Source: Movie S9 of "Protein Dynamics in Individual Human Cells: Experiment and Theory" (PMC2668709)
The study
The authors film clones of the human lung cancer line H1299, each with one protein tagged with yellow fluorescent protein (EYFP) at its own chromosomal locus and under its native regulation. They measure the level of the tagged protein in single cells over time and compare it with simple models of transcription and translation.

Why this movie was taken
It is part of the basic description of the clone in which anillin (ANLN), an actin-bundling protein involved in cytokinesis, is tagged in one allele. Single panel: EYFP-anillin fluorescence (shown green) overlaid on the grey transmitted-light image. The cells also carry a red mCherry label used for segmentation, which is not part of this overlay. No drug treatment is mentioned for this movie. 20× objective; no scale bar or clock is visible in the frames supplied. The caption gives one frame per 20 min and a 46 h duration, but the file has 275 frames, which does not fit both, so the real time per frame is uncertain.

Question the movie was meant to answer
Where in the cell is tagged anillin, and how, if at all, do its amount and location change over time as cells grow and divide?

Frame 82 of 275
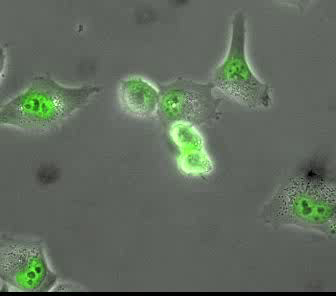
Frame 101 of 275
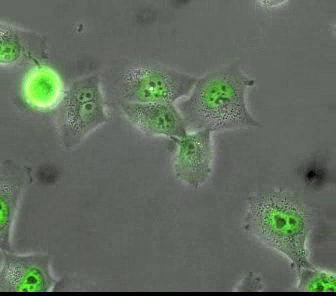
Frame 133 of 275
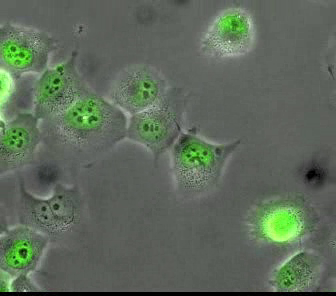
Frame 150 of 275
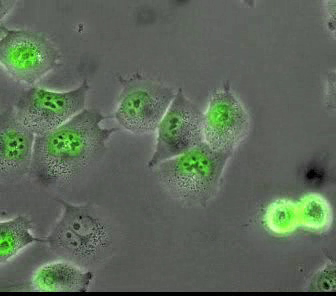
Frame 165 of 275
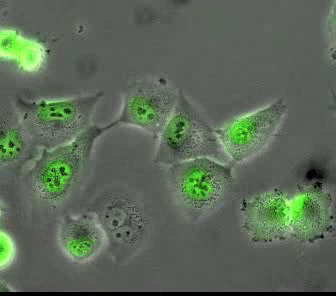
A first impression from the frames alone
One binucleate cell clears anillin almost to background and does not recover while neighbours divide around it. Seen: the cell arrives with two labelled nuclei, loses more than half of their signal by frame 101, is near background by about frame 133, and stays pale to frame 275 without dividing. That is longer than the complete 161-frame loss-and-recovery cycle of the middle cell's daughters. Known: anillin falls after mitosis through APC/C, and H1299 lacks p53. Inference: it left mitosis without cytokinesis and then entered a durable non-cycling state, with sustained degradation and little new synthesis, by a p53-independent route. The later merged sisters recover anillin, so binucleation alone does not explain it. Silencing or loss of the tagged allele is an alternative, although the initial label shows that the protein was once made.

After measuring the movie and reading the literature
One cell loses anillin and never regains it
In a cancer line whose cells normally lose part of their anillin after dividing and then rebuild it, one two-nucleus cell kept losing tagged anillin to almost nothing and did not divide, but a one-nucleus cell did the same for as long as it was filmed, so two nuclei are not needed for the loss.

Untested first: this movie carries no cell-cycle marker, DNA measure or stain for untagged anillin, and the cell's own mitosis was out of view. Its state and the mechanism are inference.

Anillin in this clone normally follows a rhythm: bright before mitosis, partly destroyed after division, then rebuilt. The source says this and plots it. The first reader pointed to one two-nucleus cell that breaks the rhythm.

The cell is real. In the raw YFP and phase movies of the same field it can be followed from frame 70 to 275. Nuclear signal halves by frame 100, is 22% at 133, 14% at 175 and 8% at 270. The remainder is slightly above its own cytoplasm and empty background. Background is steady and neighbours stay bright. Nine of nine comparison tracks dip to 31-73% after division and then rise. The cell does not divide in 204 frames, whereas two daughters of a neighbour take about 154-161 frames to their next mitosis.

The decline is no faster than ordinary post-mitotic loss; the missing recovery is the unusual part. A prolonged G1/G0-like state is the best explanation, at about 60%. Loss or silencing of the single tagged allele, at about 30%, is not excluded.

Binucleation is neither necessary nor sufficient on the small counts here. One mononucleate daughter of a normal bipolar division at frame 218 falls from 96 to 14 by frame 275; at the same age eight of nine comparators are at 70-99% and the ninth, at 34%, later recovers. One apparent binucleate cell formed late from two adjoining cells recovers.

Several measurements limit this. The clearing daughter was seen for only 57 frames. Its sister was still declining when it left view at 34 frames, and a comparator that fell to 31% recovered, so shared sister fate is not established. The pale cell's two nuclei together start with about the signal of one normal daughter nucleus, not two, which does not favour a just-failed cytokinesis. Two other-protein movies showed no clearing in the frames sampled; they cannot test anillin.

The nearest paper opened shows spontaneous quiescence with undetectable Geminin in other cells; anillin reporters already mark cycling cells. What is left is one example in H1299. Source figures S7 and S8, which show ANLN dynamics, do not show it; the S1 blot was not opened. Real time per frame is uncertain, since Text S1 says 92 h and the captions 46 h.

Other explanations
1. Loss or silencing of the single tagged allele, untagged anillin normal: about 30%. For: only one allele is tagged, and decay without synthesis would look the same. Against: it does not explain the absence of division in the binucleate cell. Mis-segregation could explain one clearing sister; it could not explain both, but the second sister's fate is unknown. Not excluded.
2. Binucleation itself causes the arrest: about 5% as a general cause. Against: 1 of 2 binucleate cells recovers and 1 mononucleate cell clears. The merged sisters joined after their anillin minimum, so they are not a perfect control for early furrow failure.
3. Ill health or a general stop of transcription: about 4%. Cells given alpha-amanitin shortly after division show no accumulation; against it, the cell spreads, moves and survives.
4. Optical or tracking artefact: about 1%, against it checks.

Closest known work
Nearest opened: PMC5608403 (passages): spontaneously quiescent CDK2-low cells occur in unperturbed populations, a prolonged-quiescent class does not divide in 24 h, and the APC/C substrate Geminin is undetectable in CDK2-low cells. Same: absence of an APC/C substrate in non-cycling cells. Differs: CDK2 sensor, MCF10A for the data read, anillin not among the 14 proteins. Left as new: only an example of endogenously tagged anillin doing this in H1299, n = 1 plus one shorter case, cell-cycle state unproved.
PMC4414935 (opened, passages): eGFP-anillin transgene reports cycling in cardiomyocytes, most of them binucleate in adult ventricle. Same: anillin reporter as a marker of cycling. Differs: transgene, mouse heart.
PMC2668709 (source, opened): normal loss and recovery in this clone.
Not opened, abstract only: PMC5249142 (zebrafish anillin-eGFP marks cycling cells), PMC554097 (title: mammalian cells lack a checkpoint for cytokinesis failure), PMC8703172 (spontaneous G0 in prostate cancer cells).

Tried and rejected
A tripolar division at f218 (which would force loss of the tag in at least one daughter): rejected, because phase and YFP show two daughters and the third nucleus is a neighbour with stable signal of about 60-77. Shared fate of both sisters: withdrawn as a finding, because one left view after 34 frames. An automatic low-intensity search over f130-275 found the second clearing lineage. One script stopped part way; its comparison was rerun. Automatic tracks contain identity swaps and background objects; comparator division times were read by eye, and several comparators are sister pairs, so the nine are not independent.

